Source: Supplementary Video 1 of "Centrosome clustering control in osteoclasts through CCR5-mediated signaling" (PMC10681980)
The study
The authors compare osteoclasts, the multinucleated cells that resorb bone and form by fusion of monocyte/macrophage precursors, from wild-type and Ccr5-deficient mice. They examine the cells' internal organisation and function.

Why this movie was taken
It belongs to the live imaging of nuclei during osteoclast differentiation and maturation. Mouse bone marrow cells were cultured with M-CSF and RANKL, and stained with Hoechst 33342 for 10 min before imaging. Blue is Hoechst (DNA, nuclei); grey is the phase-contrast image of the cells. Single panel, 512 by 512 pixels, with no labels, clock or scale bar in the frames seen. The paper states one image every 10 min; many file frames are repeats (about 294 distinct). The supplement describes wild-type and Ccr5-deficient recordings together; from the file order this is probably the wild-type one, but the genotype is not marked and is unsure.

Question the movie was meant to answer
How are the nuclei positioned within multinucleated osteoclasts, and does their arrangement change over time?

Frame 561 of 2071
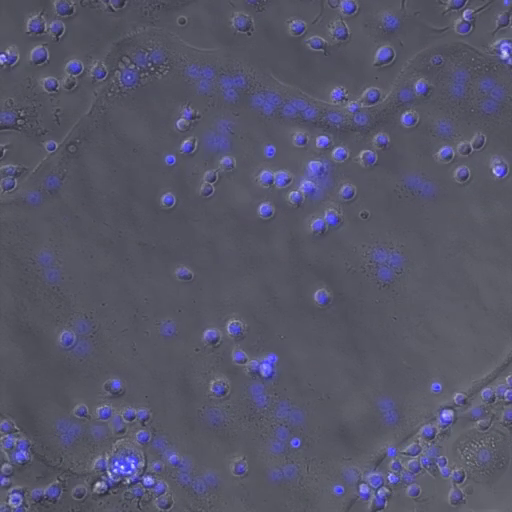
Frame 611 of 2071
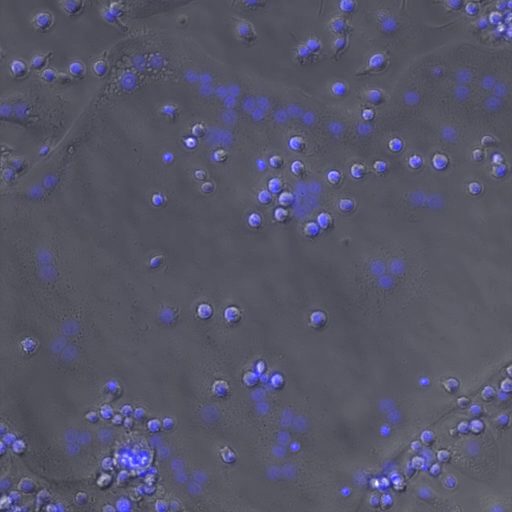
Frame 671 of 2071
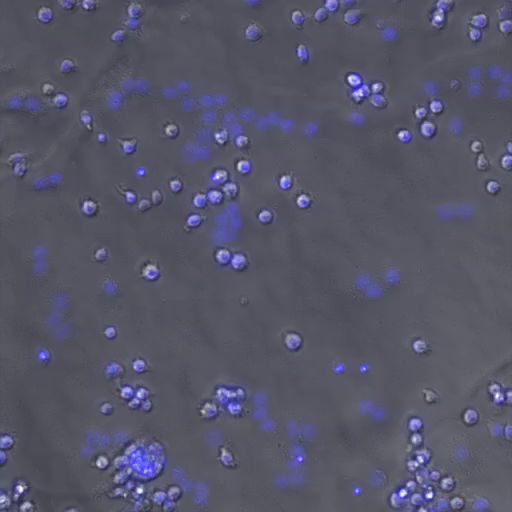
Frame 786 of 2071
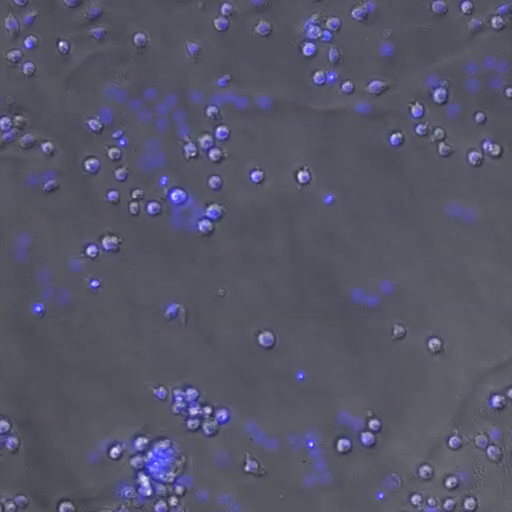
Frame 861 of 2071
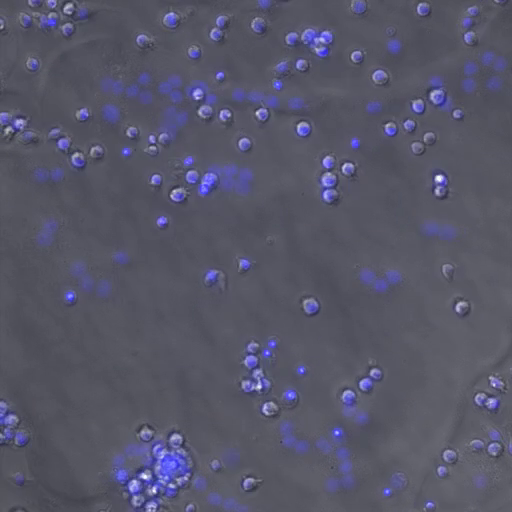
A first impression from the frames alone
A packed nuclear cluster moves through the syncytium as one unit, briefly forms a rosette, then breaks up at the cell edge. The frames show the cluster staying compact while it changes shape, crosses the interior and changes heading (611-931). Around 769-786 it has a small nucleus-free centre. On reaching the upper margin (1006-1071) it narrows, joins the edge row nucleus by nucleus, and spreads into a stack by 1124. Osteoclast nuclei are known to be positioned by microtubules and motors. My inference is a switch between two states: nucleus-to-nucleus coupling, perhaps around shared centrosomes, and nucleus-to-cortex retention that outcompetes it. Coupling that lasts for hours and is lost on contact with the edge is not explained by the background. Passive carriage of a viscous, organelle-rich patch is the main alternative.

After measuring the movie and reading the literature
Nuclear clump drifts, forms ring, joins cell edge
In one giant bone-resorbing cell, a clump of roughly ten nuclei stayed together for hours, was first carried with its surroundings, opened into a ring around a nucleus-free spot for almost three hours, then moved independently to the cell edge, where it flattened but did not break up.

What could not be tested comes first: this movie carries no tubulin, centrosome, motor or actin signal, and the account below rests on one clump in one cell. The proposed break-up at the edge, on which a two-state switch depends, is contradicted by the images.

An osteoclast is one large cell with many nuclei, and where they sit reflects its internal skeleton. A compact clump of roughly ten dim, halo-free nuclei is present from the first frame. It drifts left and down, turns near 770, and reaches the upper margin near 1030-1065.

The rosette is real. A central gap 11-25 grey levels deep is present in every image from 709 to 869, almost three hours at 10 min per image. Other crowded nuclear groups in that period never exceed 7.9 (153 positions). Shallower gaps earlier and later are less secure, since crowded groups across the longer interval reach 15.5.

The journey has two parts. At first the clump moves like the edge row and even like cells floating above, so carriage with the upper cell region is enough, although deep interior nuclei lag behind. From 800 to 1010 it moves relative to the row, the interior nuclei and the floaters alike, with every interval excluding zero. Plain carriage fails there; active pulling or a local flow must act, and I cannot tell which.

At the edge the clump lengthens, its upper nuclei meet the row first, and it flattens into a dense stack by 1049-1149. It remains a packed mass through 1397, with a packed V-shaped group at 1405-1609. Neighbours in the clump were not held more rigidly than nuclei elsewhere, but few pairs could be followed.

The paper already contains much of this. It reports that mutant nuclei go to the edge and form mostly 5-10-nucleus clusters, and Fig 5C pictures fixed nuclear rings around a tubulin- and cathepsin-K-rich centre. That makes a microtubule and vesicle focus a serious explanation for the rosette, though it is not shown here and the clump held together when the gap was absent. Video 2, which has the layout of the wild-type series, holds a larger open-centred cluster that stays inside the cell; the present cell is therefore probably Ccr5-deficient, an inference.

What is left as new is the time course: one ring opening and closing, and an intact clump entering the edge row. That is a modest new case of known behaviour.

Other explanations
1. A microtubule and vesicle focus at the centre organises the ring: about 45% as a contributor to the rosette. For: source Fig 5C shows, in fixed wild-type and Rho/Rac-rescued cells, nuclei in rings around a tubulin- and cathepsin-K-rich centre; osteoclast centrosomes cluster and nuclei nucleate microtubules. Against: no marker in this movie; the clump stays together when the hole is absent (877-917); in Video 2 the gap contains vacuoles or granules early on; if this is a Ccr5-deficient cell, Fig 5C's mutant image shows scattered nuclei without a ring.
2. Active pulling to the edge by microtubules and motors on the second leg: about 50% as a contributor (raised after). For: motion independent of row, interior and floaters. Against: local cytoplasmic flow would look the same; no perturbation.
3. The proposed two-state switch, coupling lost to edge retention: about 5%. For: elongation and joining from the top. Against: packing is not lost.
4. Purely passive carriage throughout: about 10%. Against: a check.
5. Artefact (drift, focus, overlying cells): under 5% for the main event.
Contributors 1 and 2 are not exclusive of the best explanation.

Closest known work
PMC10681980 (opened, nearest): same experiment; nuclear clusters, nuclei going to the edge in mutants, and fixed nuclear rings (Fig 5C). Left as new: the time course of one ring opening and closing, and entry of an intact clump into the edge row.
PMC11175614 (opened): control osteoclasts gather centrosomes into one or few microtubule-organising clusters, lost without ninein; fixed cells, no travelling clump in passages read.
PMC12863296 (opened): centrosomal and nuclear-envelope microtubule organisation coexist in osteoclasts; possible mechanism; no live tracking of clumps in passages read.
PMC3349023 (opened): live osteoclasts split into compartments each carrying nuclei; differs in being whole-cell fission.
PMC5640514 (search listing only, not opened): nuclear-envelope microtubules position nuclei in muscle.

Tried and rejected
Stage drift (median step shift 0.3 px). Floating cells mistaken for inner nuclei (separated by phase texture). Purely passive carriage: fits the first leg, fails the second. Hole as a by-product of any crowding: rejected for the 709-869 rosette (crowded control maximum 7.9 at 705-870) but not for the shallower gaps. Break-up at the edge: rejected. Special rigidity of the clump: no support, underpowered. Mask area: unusable, merges with floaters and the row. Matching Video 1 to Fig 2C mutant stills: no secure match. Could not be run: any test of microtubules, motors, centrosomes or actin; replication of edge entry in another movie.

